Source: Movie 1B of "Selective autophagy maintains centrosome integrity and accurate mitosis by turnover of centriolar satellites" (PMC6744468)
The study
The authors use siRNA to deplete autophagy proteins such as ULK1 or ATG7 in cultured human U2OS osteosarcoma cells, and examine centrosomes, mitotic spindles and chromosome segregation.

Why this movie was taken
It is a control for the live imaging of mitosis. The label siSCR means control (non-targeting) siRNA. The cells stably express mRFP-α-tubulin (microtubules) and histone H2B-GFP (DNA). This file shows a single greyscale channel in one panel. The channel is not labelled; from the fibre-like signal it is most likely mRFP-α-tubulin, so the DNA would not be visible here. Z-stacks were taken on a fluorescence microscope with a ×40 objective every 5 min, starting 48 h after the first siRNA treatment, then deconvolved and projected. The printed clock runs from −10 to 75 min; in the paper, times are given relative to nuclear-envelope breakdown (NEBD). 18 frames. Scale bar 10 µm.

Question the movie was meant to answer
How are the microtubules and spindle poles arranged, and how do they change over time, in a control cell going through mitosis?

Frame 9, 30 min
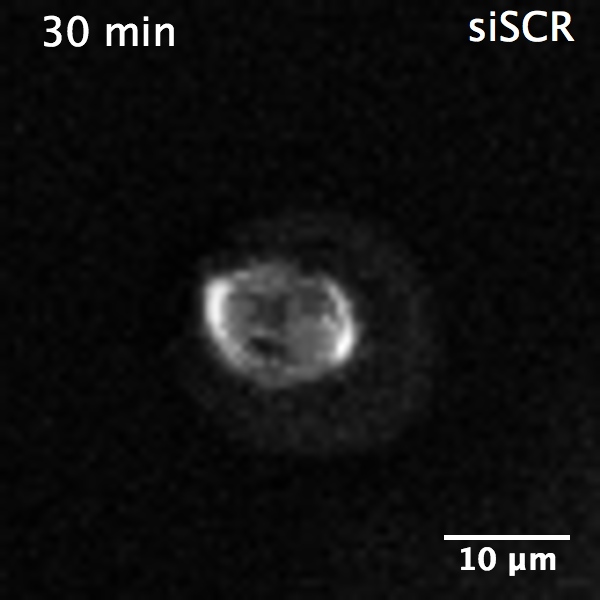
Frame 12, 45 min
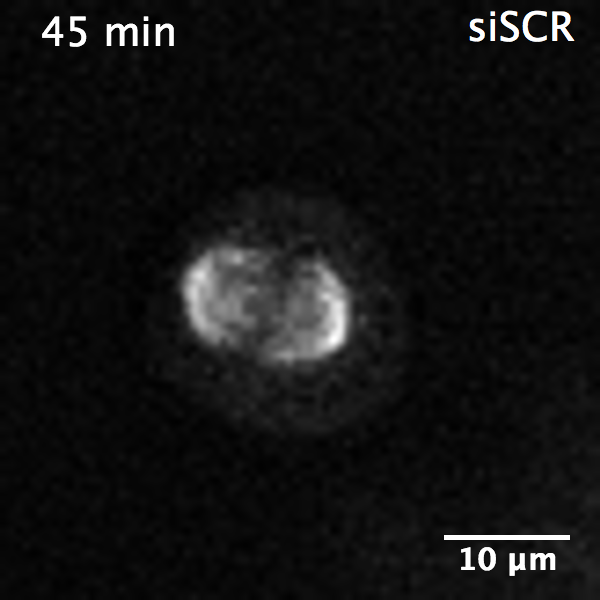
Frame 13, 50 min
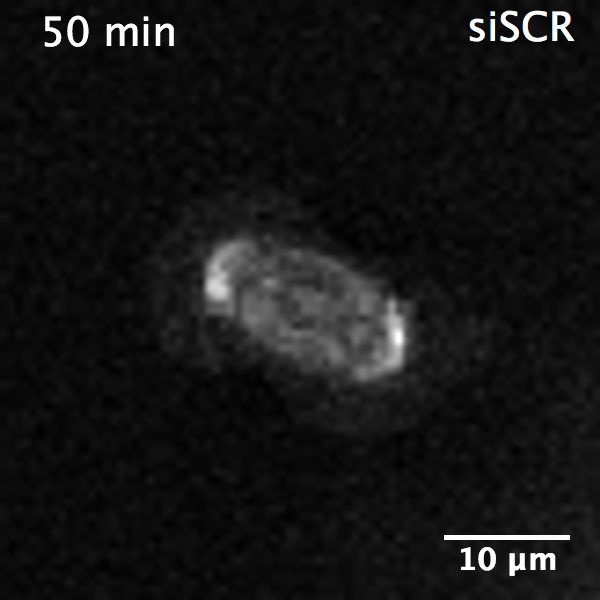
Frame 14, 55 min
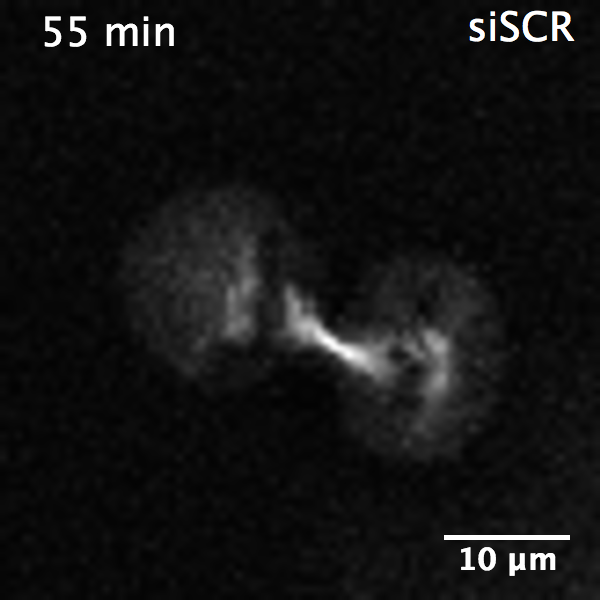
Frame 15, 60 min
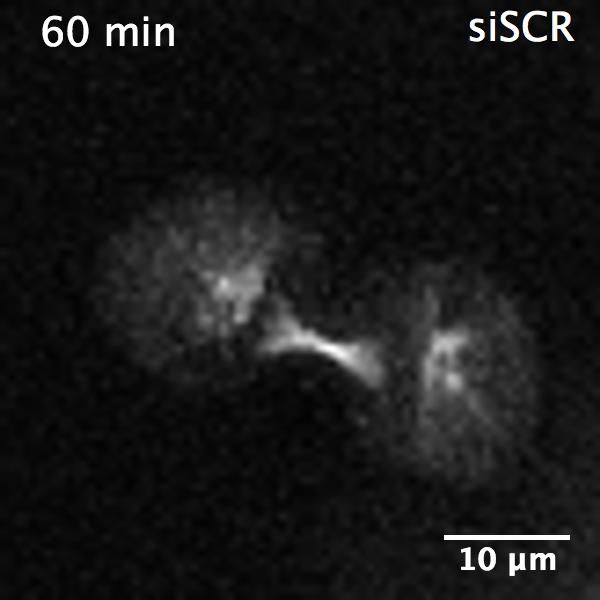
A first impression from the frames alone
Off-centre metaphase spindle is re-centred during anaphase, with cortex and pole moving apart on the crowded side. Frames: at 30-40 min one pole lies about 1 µm from the edge of the faint round cytoplasm, and the opposite pole about 6 µm from its edge. By 50 min the crowded pole has roughly 4-5 µm of cytoplasm behind it. By 55 min it has about 9 µm, against about 5-6 µm behind the other pole. Between 45 and 50 min the spindle midpoint also shifts about 3 µm toward the roomier side. The two daughter bodies look similar in projected size, which the metaphase position would not predict. These are eye estimates, but pole-to-cortex distance does not depend on field drift. Known: in HeLa cells, off-centre spindles can be corrected in anaphase by cortical dynein and asymmetric membrane elongation. Inference: this control does the same, with the polar cortex expanding behind the crowded pole. Note 5 recorded the offset, but no note followed its correction. A similar correction might be weakened in autophagy-depleted cells and would be missed if only pole number were scored.

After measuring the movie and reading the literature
Off-centre spindle evens out during anaphase
In the one control U2OS cell that could be measured (1 of 1), the spindle sat nearly 3 µm off-centre in metaphase, yet within about 10 minutes it was close to centred and the cell cleaved into two bodies of similar projected size, much as already described for human cells.

What cannot be tested comes first. There is no membrane marker, no 3D stack, no dynein or NuMA signal, and only one cell that divides with its edge visible (1 of 1). The siULK1 and siATG7 cells show no anaphase in the frames viewed, and Movie 4A shows only DNA.

Within that limit the observation is real. The tubulin haze outlines the rounded cell, and the edge agrees across thresholds at 30 and 35 min. From 30 to 40 min one pole lies 1.9-2.7 µm from the edge and the other 7.3-7.6 µm, putting the spindle midpoint 2.8-3.0 µm off-centre. At 50 min the gaps are 5.4 and 7.3 µm. The midpoint then coincides with the cell centroid, but remains 1.2 µm from the bounding-box centre, so "nearly centred" is the safe wording.

Movie 1A is the same cell with DNA. It shows a plate to 40 min, a broadened mass at 45 min and separated sisters at 50 min. The plate split the projected cell 95 to 185 µm²; the furrow splits it 154 to 154, then 188 to 213. A volume proxy leaves the formerly crowded daughter smaller (0.83, then 0.73), and at 55 min the chromosome-to-edge gaps are uneven the other way, 10.8 and 6.3 µm.

Timing is less sure than geometry. The offset is already 1.7 µm at 45 min, and a brightness-weighted centroid has it at 1.2 µm at 40 min, so some of the shift may precede anaphase. In the arrested siULK1 cell the same kind of centroid moves from 3.35 to 0.30 µm off-centre, a weak hint that wandering occurs without anaphase.

The proposed cause is untested, and its signature is mixed. Against a neighbouring nucleus, from 45 to 50 min the roomy pole moves 4.4-4.7 µm outward, the crowded pole 1.4-1.5 µm inward, and the roomy edge extends further (5.6-6.6 against 1.7-2.0 µm). In the cell's own frame the roomy side still leads at first, but by 55 min the crowded side has extended slightly more (5.4-6.4 against 4.4-5.0 µm). Selective elongation behind the crowded pole is therefore neither shown nor excluded.

Fig. 1b prints this cell without comment on position, and the passages found in the paper do not measure it. The review I opened states that human spindles continue centring through anaphase, sometimes by asymmetric membrane expansion; the primary paper was not available. What remains is one further example, in a U2OS control. No evidence here bears on autophagy.

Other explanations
1. Selective crowded-side membrane elongation with the opposite pole anchored (the published scheme). For: cytoplasm behind the crowded pole grows 2.0 to 5.4 µm; over 45-55 min, in the cell-centroid frame, the crowded side extends slightly more (5.4-6.4 against 4.4-5.0 µm). Against: in 45-50 min the roomy side extends more in both frames (lab 5.6-6.6 against 1.7-2.0; cell frame 4.1-5.2 against 3.0-3.5), and the roomy pole moves outward 4.4-4.7 µm in the lab frame. Neither excluded nor shown; as the main cause about 25%.
2. Symmetric anaphase elongation and cleavage, with near-equal daughters a by-product of cytoplasmic flow. For: both edges extend. Against: midpoint translates about 3 µm toward the roomy side relative to the landmark. About 25%; may act together with the best explanation.
3. Late-metaphase wandering rather than anaphase correction. For: offset already falling at 45 min; tubulin centroid low at 40 min; the arrested siULK1 spindle's tubulin centroid goes from 3.35 to 0.30 µm without anaphase, though this brightness-weighted measure disagreed with pole position by 1.6 µm in frame 11 of the control. About 20%.
4. Tilt or projection: spindle centred in 3D. Against: a lateral offset of 2.8 µm cannot come from tilt about a central point; pole separation steady 10.1-10.5 µm. About 5%.
5. Edge or deconvolution artefact. Against: frames 9-10 agree across thresholds; H2B plate is offset 2.2-2.7 µm. About 5%.
6. Stage drift: neighbour nucleus jitters up to about 2 µm, but pole-edge distances are immune and the 45-50 min shift change is about 2 px.

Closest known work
Nearest opened: PMC4169663, a review describing Kiyomitsu & Cheeseman 2013: centring continues through anaphase, sometimes by asymmetric membrane expansion beside the pole that is too close, equalising pole-to-membrane distances, provided the other pole stays in place; also that spindles of metaphase-arrested HeLa cells oscillate relative to the cortex. Same: off-centre metaphase, pole-edge distances even out, similar daughters. Left as new: one U2OS example, in which the opposite pole also moves outward relative to a neighbouring nucleus and both edges extend.
Kiyomitsu & Cheeseman 2013: not opened (id tried was not in the open collection); known only through the review.
PMC6037469: opened, no passage matched.
PMC4536468 and PMC8490981: only openings seen in search; plate centring within the spindle, and polar actomyosin loss in anaphase.
The one search on autophagy and spindle position showed no paper whose listed opening reports spindle centring.

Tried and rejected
Stage drift (neighbour registration; frame 15 registration inconsistent between templates and not relied on). Edge threshold and axis dependence. Tilt (steady pole separation). siULK1/siATG7 as controls for correction: no anaphase, so dropped; their centroid wandering is only a weak comparison, because that measure and pole position disagree in control frame 11 (1.2 against 2.8 µm). Movie 4A: no cell edge.

